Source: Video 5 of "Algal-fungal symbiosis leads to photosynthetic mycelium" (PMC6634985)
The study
The authors grow the marine alga Nannochloropsis oceanica (Noc, strain CCMP1779) together with the soil fungus Mortierella elongata (strain AG77, cleared of its endosymbiotic bacteria). They use microscopy and isotope tracers to study how the two organisms interact physically and exchange nutrients, over days to months.

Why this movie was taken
It is part of the light microscopy of co-cultured alga and fungus, looking closely at a hypha and the cells and bodies around it. It is a colour light microscope video with no fluorescent marker described. Algal cells are green; fungal lipid droplets are described as blue green to gray. Text and arrows added to the frames point out Noc cells, a lipid droplet and other organelles. It is a single panel, and the view differs between the first and last frames. The age of this co-culture is not stated; related still images are from 1 to 2 months. No clock, frame interval or scale bar is given; Noc cells are about 2–3 µm across.

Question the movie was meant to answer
Where do the algal cells lie relative to the fungal hypha, and what other structures can be seen near them?

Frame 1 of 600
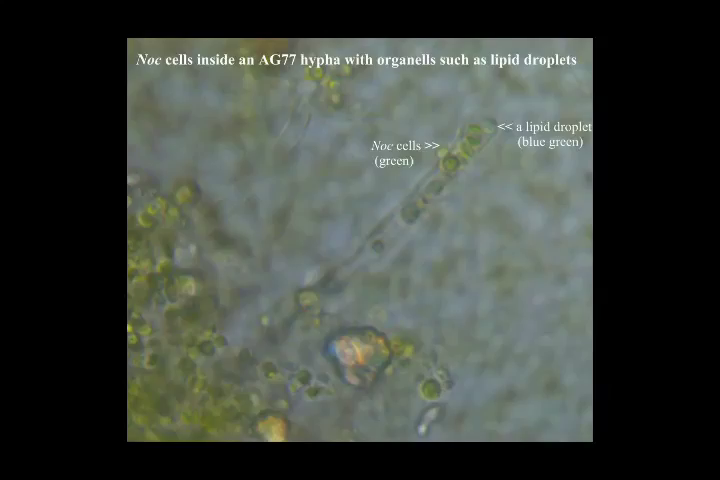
A soil fungus and a photosynthetic alga are sharing a culture, and the question is whether the fungus merely holds algal cells at its surface or carries them inside its hyphae. Noc is a walled unicell whose chloroplast pigment identifies it without a stain. Mortierella grows as tubular hyphae, generally with few cross-walls, so organelles and lipid droplets can move along a shared cytoplasm; the genus is known for storing much of its carbon as oil. In such a partnership the alga could supply fixed carbon and the fungus nitrogen or other nutrients, though this view cannot measure exchange.

Here, many Noc cells remain free or clumped beside the fungus, while one straight hypha extends away from the clump. Several pigmented cells are packed in its far portion, lined up between its two side walls, next to the labelled lipid droplet. Nearer the clump, the hypha holds only a few rounder, duller bodies, possibly droplets, vacuoles or paler algae, and looks otherwise fairly clear. The cells' alignment within the walls fits the authors' label of algae inside the hypha, but a single focal plane cannot exclude some lying just above or below it. How they entered, and whether they are alive, is not shown.

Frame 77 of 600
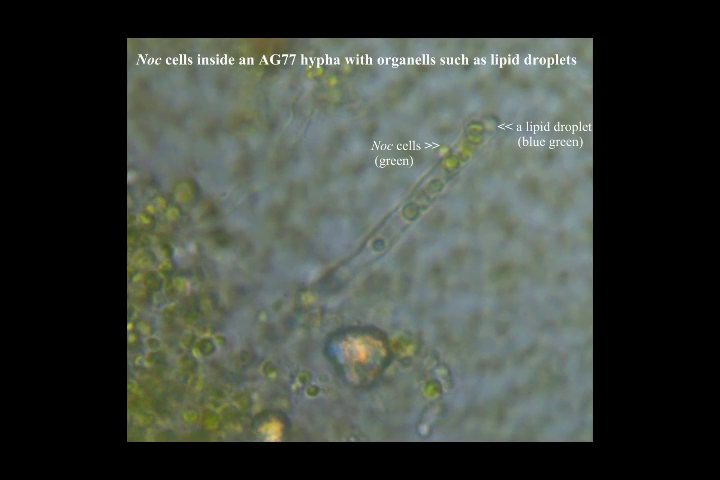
The hypha's contents hold their places: neither the algae nor the duller bodies travel along the tube, so there is no visible cytoplasmic streaming here. With no clock, slow transport cannot be excluded, nor can we tell whether this stretch of fungus is active or quiescent. What changes is the focus, and it helps with the question. Both hyphal walls now sharpen together with the row of Noc cells between them, while parts of the free clump shift in and out of focus. Sharing a depth with the walls makes it more likely that these algae lie within the hypha, although one small body at the wall's edge could still be outside.

The rounder bodies nearer the clump now show crisp rims and pale, grey-green to bluish centres, without the strong pigment of the algae. They are therefore probably fungal lipid droplets, or possibly vacuoles, rather than paler algae. If so, the fungus keeps oil stores in the same compartment as the algal cells, but the source of that carbon is not shown.

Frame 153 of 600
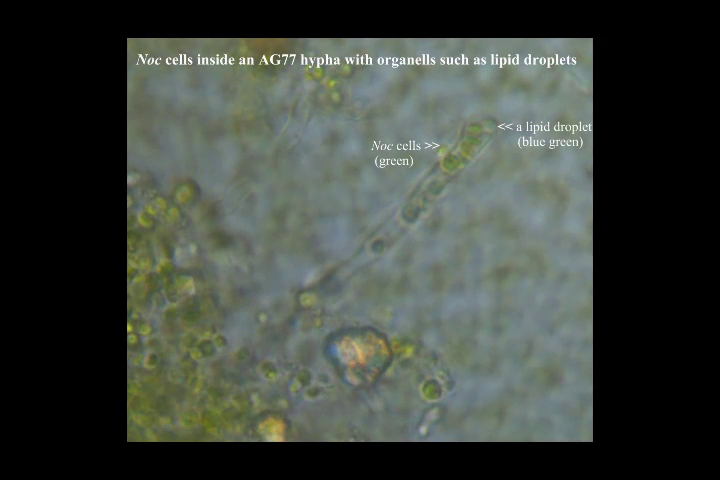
The fungus still holds its algae and droplets in fixed positions, with no transport, division or release visible; the changes come from the focus passing to another depth. At this depth the hyphal walls soften, yet the Noc cells in the far portion stay in line between them. That favours enclosure, although a small pigmented body at the wall's outer edge remains ambiguous.

The change in focus also helps separate the two kinds of contents. The algae stay strongly pigmented as their outlines change, as expected for cells whose chloroplasts absorb light. The bodies nearer the clump lose their crisp rims and pale centres and become dark grey-blue smudges, so their contrast comes largely from refraction. This fits lipid droplets but does not exclude vacuoles. The labelled droplet at the far end now looks more blue-green, matching the authors' description of fungal lipid.

Where the hypha meets the clump, a paler, probably algal cell comes into focus, but whether it is attached or merely adjacent is unclear.

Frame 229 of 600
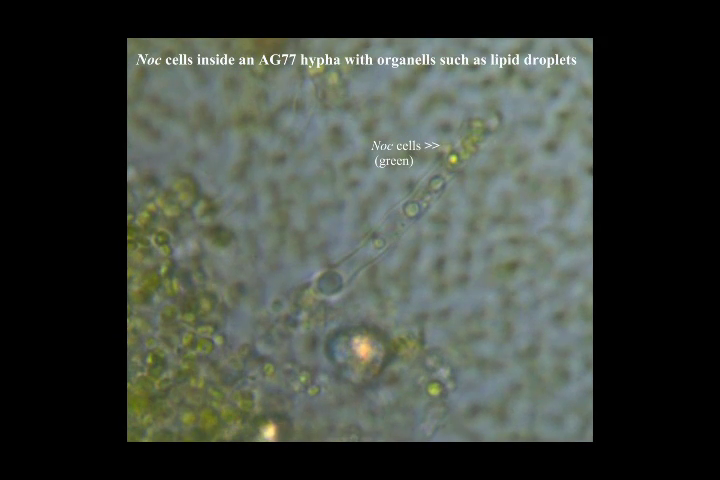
The hypha proves to be more crowded than it first looked: a large, round, grey-blue body occupies most of its width where it meets the algal clump. It was only a dark smear at the previous depth and sharpens gradually without moving, so the focus has revealed it rather than the fungus forming it. Larger than the Noc cells and lacking their pigment, it is probably a big lipid droplet or a vacuole. Tiny granules also appear between the smaller bodies, perhaps minor droplets or other organelles.

Those smaller bodies have regained pale centres, again behaving like refractile spheres. The Noc cell nearest them now also focuses light into a bright spot, so a bright centre alone cannot identify lipid; pigment remains the better guide. The near walls are crisp while the far algae blur, suggesting that the hypha tilts through depth. The pale cell at its base blurs as the large body sharpens, so it probably lies at another depth, outside the hypha.

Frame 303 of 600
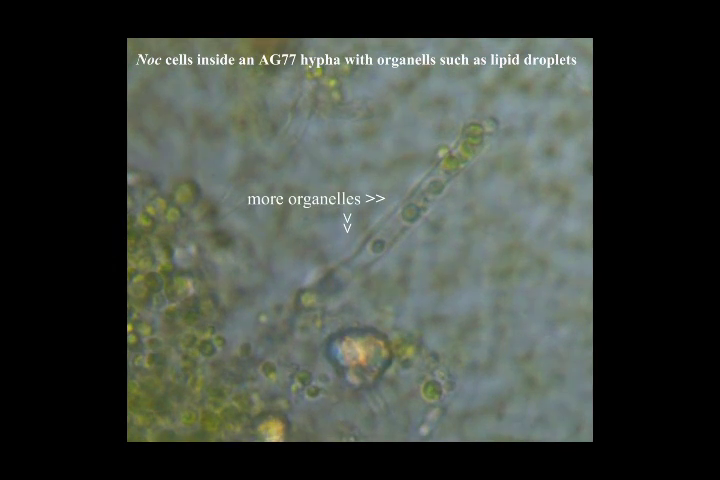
The fungus holds its contents still, and the Noc cells' place in the hypha is now clearest: the focus reaches the far portion, where several evenly pigmented cells, packed in a row, sharpen together with both walls. That strengthens the case for enclosure. By contrast, the small pale-green body at the outer edge of the wall projects beyond it, so it is probably an alga stuck to the surface.

The smaller bodies, now labelled as organelles, switch from pale to dark centres without moving, as refractile spheres do when focus passes through them. The Noc cell beside them loses its bright spot and stays green. Two of the bodies look slightly greenish, so paler algae cannot be fully excluded, though droplets or vacuoles remain likelier. The large basal body fades as the pale cell beside it sharpens, supporting different depths for the two. Nothing here shows whether the algae are alive.

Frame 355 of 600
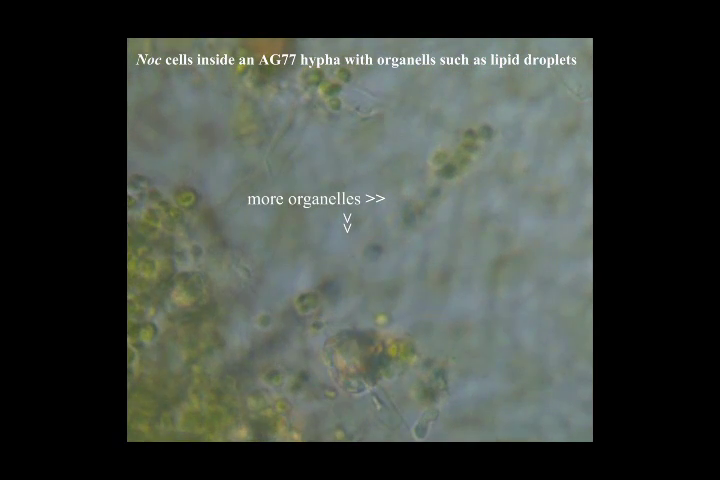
The focus leaves the hypha in two stages with a pause between them, while its algae and organelles keep their order, so the fungus is neither collapsing nor releasing its contents. The thin, transparent walls vanish first because they show mainly by refraction; the row of Noc cells persists as soft green shapes because chloroplast pigment absorbs light. The row blurs along with the walls, as enclosed cells should, although a cell lying just against the wall could blur similarly. The small pale body on the wall's outer edge behaves differently: it sharpens into a round green cell as the walls fade, before blurring too. It is therefore probably a Noc cell on the surface, at a slightly different depth from the row.

The body nearest the clump and the droplet at the far end turn dark blue-grey without obvious pigment, favouring lipid droplets or vacuoles, but the middle body keeps a faint green tint and remains uncertain. Outside the hypha, the cell at its base shows a sharp rim and patchy green contents, so it is probably a Noc cell and its earlier paleness was a focus effect. Other free algae sharpen near fine filaments, possibly other hyphae, so Noc cells also lie outside this one.

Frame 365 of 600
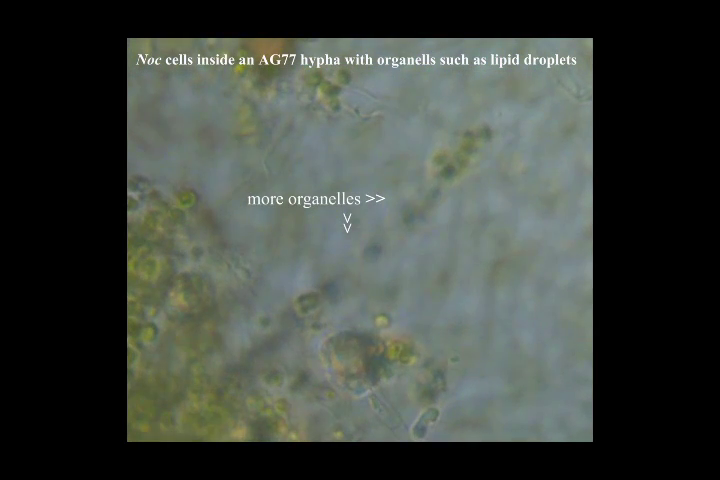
The fungus and algae do not rearrange: the hypha's green row and the bodies nearer the clump keep their places and spacing as the focus moves gradually further from them. The walls are now lost, so this depth adds nothing to the case for enclosure.

The new information concerns the surroundings. Beside the small group of free Noc cells, a fine, curved filament, probably a thin hypha, sharpens while the lowest algae soften. The two therefore lie at slightly different depths, which suggests that these algae sit against or near the filament rather than inside it.

Near the base of the labelled hypha lies a rounded, brownish body much larger than a Noc cell. A strand with two thin edges, roughly as wide as a Noc cell, runs from its lower edge and holds a narrow refractile inclusion, so it is probably part of another hypha. The large body could be a swollen fungal structure or an aggregate of cells and debris; its rim blurs here without bursting or shrinking. A short, elongated body near the strand's far end shows darker contents, but its identity is unclear.

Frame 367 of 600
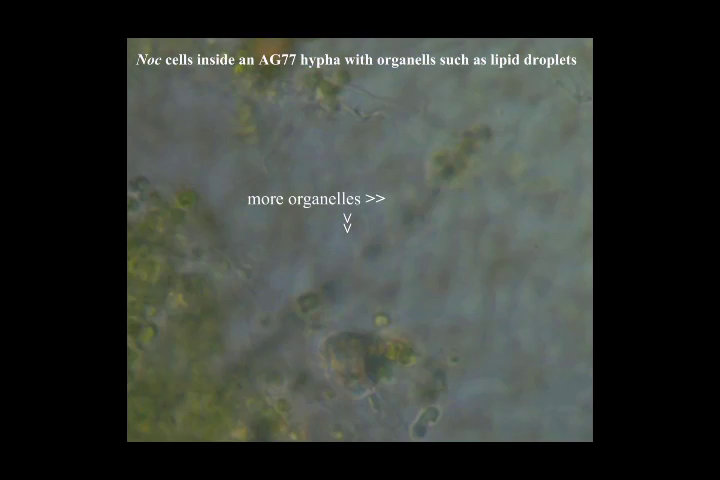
The fungus and its algae did not visibly change over these few frames. The Noc row in the hypha, the bodies nearer the clump and the large brownish body all keep their places and outlines. The whole field, including the areas between structures, dims together in a single step. This is therefore a change in illumination, exposure or editing, and the duller green of the Noc cells is not evidence of bleaching or chlorophyll loss.

The free Noc group beside the fine filament softens a little more while the filament stays traceable, which weakly supports the earlier reading that the two lie at different depths. The hyphal walls remain out of focus, so the case for enclosure is unchanged. An interval this short, with no clock, cannot show whether the cells are alive or exchanging nutrients.

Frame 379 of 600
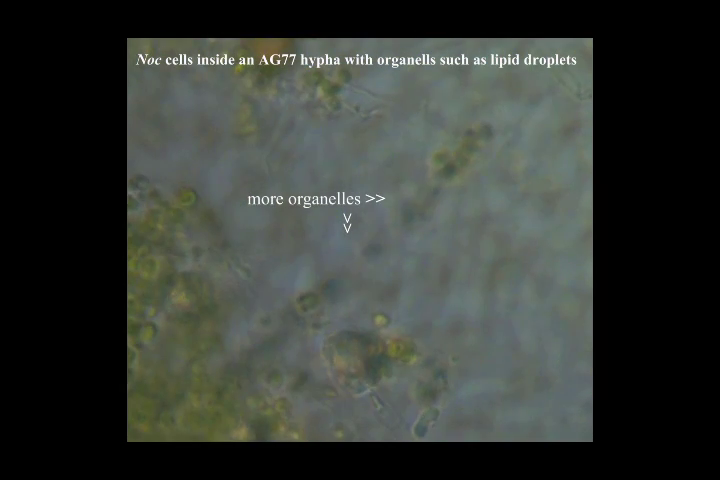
The fungus and algae barely change: the field stays dim, and a long still stretch ends with only a slight shift of focus back toward the hypha. The hypha's Noc row becomes marginally more distinct and its walls stay unresolved, so this adds nothing to the case for enclosure.

In the free group, the lowest Noc cell regains some of its outline while the fine, curved filament beside it remains traceable. Both are partly in focus at once, so they can be only slightly separated in depth; the algae may well be touching the filament.

Below the brownish body, the two-edged strand keeps its course and its narrow inclusion brightens a little, as a refractile body would with a small focus change. The strand still fits a hypha, which could belong to the large body, pass beneath it or hold an aggregate together. Green, Noc-sized bodies remain clustered on one side of it.

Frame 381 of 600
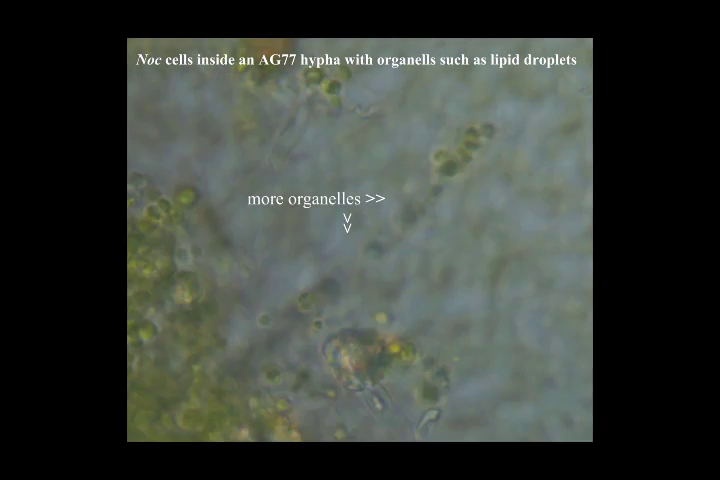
The fungus and algae keep their arrangement while the view jumps, between two consecutive frames, to a brighter field focused closer to the labelled hypha. Focus and brightness change together, so footage may have been cut here and the time that passed is unknown.

The hypha's soft green row resolves into separate round Noc cells, mostly in single file, with a greyer, weakly pigmented body at the far end that fits the labelled droplet. At the near end two cells sit side by side, one paler with a bright rim and the other darker. They probably lie at different depths, and the paler one may be the alga thought to be stuck to the surface. The walls are still unresolved, so the row's alignment is consistent with enclosure but does not prove it.

In the free group, the Noc cells sharpen while the neighbouring filament breaks into a short piece, the reverse of the earlier change. That strengthens the reading that these algae lie beside the filament. The short, elongated body near the brownish mass switches from dark to pale, clear contents inside a sharp rim. Its darker contents were therefore mainly refraction, and without evident pigment it is more likely a fungal fragment or spore than an alga.

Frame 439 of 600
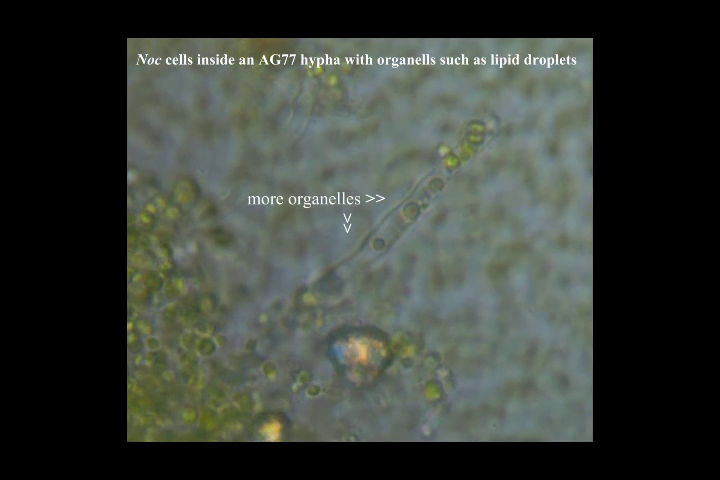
The fungus holds its algae and organelles in the same order after the focus has travelled away and back, so there is still no sign of transport or release. Both hyphal walls reappear, flanking the Noc row and continuing past the three rounder bodies with no visible cross-wall between them. This renews the case that algae and organelles share one compartment, though a thin septum could be missed. The small pale body projects from the outer edge of the wall, again fitting an alga on the surface. The patchy green cell at the base sharpens before the walls do, then blurs, supporting its place outside the hypha.

The large brownish body regains the thick dark rim and bright, multicoloured interior it had in the opening frames. Its bluish and orange sides suggest that strong refraction gives much of its colour, though pigment is not excluded. That makes a mineral particle or dense aggregate likelier than the swollen fungal structure suggested earlier. Its strand fades as focus leaves that depth. The final stretch is nearly static.

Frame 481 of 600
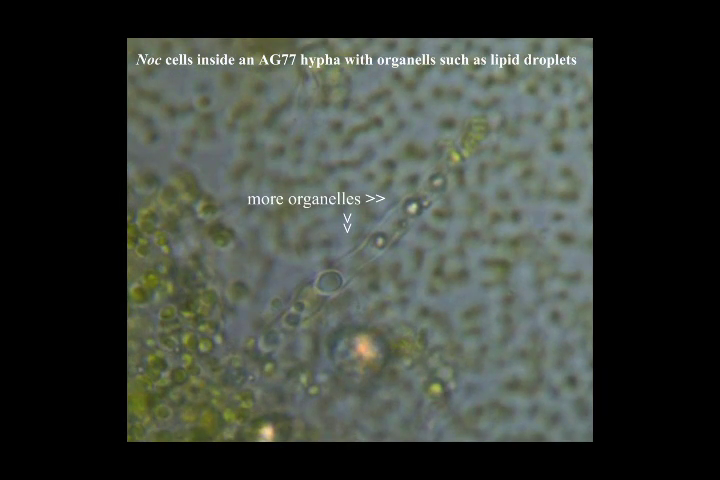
The hypha holds its contents in place while the focus shifts gradually toward its clump end, showing that the tube continues beyond the large body. Both walls flank that body, which sharpens into a smooth, unpigmented sphere nearly as wide as the tube, then run on around two smaller grey-blue bodies toward the free Noc cells. The earlier "base" was therefore only where the hypha left focus. The patchy green cell there overlaps this newly visible stretch, so it may lie against the hypha, and its place outside is less certain.

The three labelled organelles pass from faintly green centres to nearly white spots inside dark rims, while the nearest Noc cell focuses a yellow-green spot. That difference favours refractile lipid droplets over paler algae. The large sphere stays grey with a thin rim, so it could be a droplet or a vacuole. Tiny granules also resolve between the organelles. The far Noc row and its walls blur, adding nothing about enclosure but fitting a hypha tilted through depth.

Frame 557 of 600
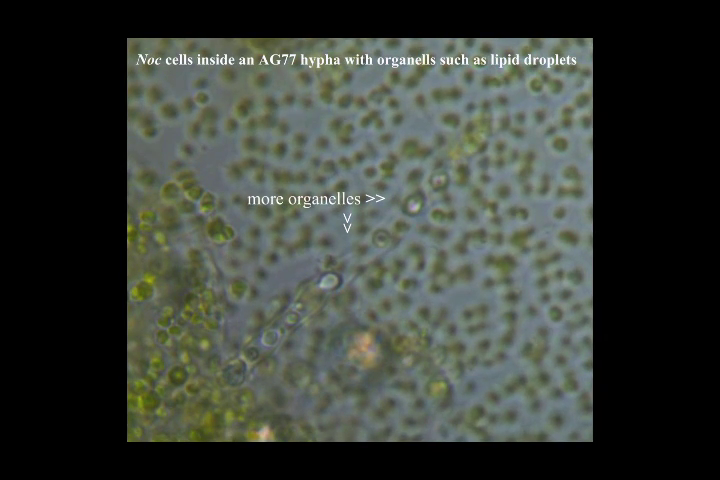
The fungus keeps its contents still while the free algae around it jostle. Most of the focus change comes early; during the nearly static stretch that follows, free Noc cells shift independently, by roughly a tenth of a cell's width, whereas most hyphal bodies and the clumped algae hardly move. Small settled cells nudged by Brownian motion or fluid flow would move like this, so the hypha's contents are probably held by a crowded or stiff cytoplasm, and the clumped algae by contact or adhesion.

The hypha now runs among the free Noc cells, holding a file of at least four more round bodies beyond the large sphere and ending, in this view, at a big grey one. These are pale or grey rather than strongly green, so this end is probably rich in droplets or vacuoles rather than algae. The large sphere turns from grey to bright and lens-like after leaving sharp focus, as the labelled organelles did earlier. That shared behaviour favours an oil droplet over a watery vacuole.

Around the hypha, dark patches resolve into a lawn of separate Noc cells, while the hypha's own green row blurs. That row therefore lies at a different depth from the lawn, which supports its association with the hypha without proving enclosure.

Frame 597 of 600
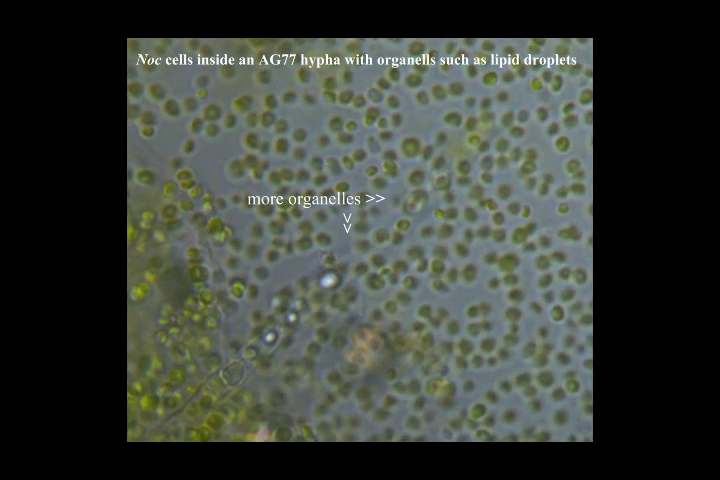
The fungus extends further than the last view suggested: beyond the big grey body, a hyphal edge continues as a fine dark line into the algal clump, so that body was not its end. A fainter, roughly parallel edge lies on the other side of some granular material, so this is either one wall of a full-width hypha or a narrower strand beside it. The round bodies keep their order while the focus moves on in a run of small steps. The large sphere and two smaller bodies beyond it become brilliant points as they leave focus. Oil, optically denser than cytoplasm, would concentrate light this way, which strengthens the lipid reading. The big grey body sharpens into a thin-rimmed, clear shape spanning the tube without such a spot. It may be a vacuole or a local swelling, but it is nearer focus, so the comparison is not decisive.

The surrounding Noc lawn sharpens, with green filling only part of many cells, as expected of a chloroplast. A few grey bodies among them lack evident pigment and could be dead algae or other cells. The hypha's algal row fades to a yellowish haze, reinforcing its separate depth but not proving enclosure.

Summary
A tubular hypha of the fungus and pigmented Noc cells share one culture, and the fungus appears to hold algae alongside its own stores. No real time can be given because the movie has no clock. From frames 1 to 303, a row of green cells lies between the hyphal walls in the far portion, with weakly pigmented or unpigmented bodies nearer the clump. By frame 229, a large sphere nearly fills the tube there. Focus leaves the hypha around frames 343–380 and jumps back toward it at frame 381, together with a brightness change that may mark a cut; by frame 409 the walls are back, with the contents in the same order. From frame 481 to 597, the focus follows the hypha past more round bodies into the algal clump, and a lawn of free Noc cells resolves around it.

Most of the change comes from focus: no transport, division, entry or release is visible. The exception is the free lawn, whose cells jostle independently around frames 518–554 while most of the hypha's contents and the clumped algae stay still. Chloroplast pigment marks the algae, while bodies that become brilliant points out of focus are probably oil droplets. Nutrient exchange is not measured.

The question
The movie answers partly. Most Noc cells lie outside the hypha, free or clumped, as frames 229 and 597 show best. One row probably lies inside: frames 77, 303 and 439 show the green cells between both walls, sharing their focus, and frame 597 places the row at a different depth from the free lawn. The hypha is roughly one and a half times as wide as a free Noc cell, which leaves room for about a single file. A cell pressed against the wall could look similar, so enclosure is not proven here. A small pale body projecting from the outer wall is probably an attached alga; it sharpens separately from the walls around frames 324–345. A commentary on this study reports that algae first attach to hyphae and later enter them (PMC6634964).

Nearby structures include the labelled lipid droplet, three labelled organelles, a large sphere, further droplets or vacuoles, fine filaments, a two-edged strand that is probably another hypha, and a refractile mass that is probably mineral or aggregate.

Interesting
1. The hypha's contents look sorted, with algae in the far portion and mostly unpigmented bodies toward the clump. This could reflect limited mixing, a hidden septum or where algae entered. The pattern is fairly clear, but this is one hypha. Confocal stacks of chlorophyll, wall and lipid stains across many hyphae would test it.

2. The hypha's contents stay put over a stretch in which free Noc cells visibly jostle, so the stillness is not just too little time for small bodies to move. A crowded or gelled cytoplasm, tethering, quiescence or death could each hold them, and slow transport could still be missed. The contrast is clear, but confidence in its cause is low. Timed imaging at fixed focus with viability and mitochondrial dyes would help.

3. Two algal profiles in the row's far portion abut closely at frame 439, as they already did at frame 77. They could be daughters of a division inside the hypha, or merely neighbours packed together or overlapping in depth. A companion six-day time-lapse from the same study is described as showing Noc cells dividing within a hypha, so division is plausible, but for this pair it is a guess. Long time-lapse imaging, or a DNA-synthesis label with three-dimensional wall imaging, could distinguish them.

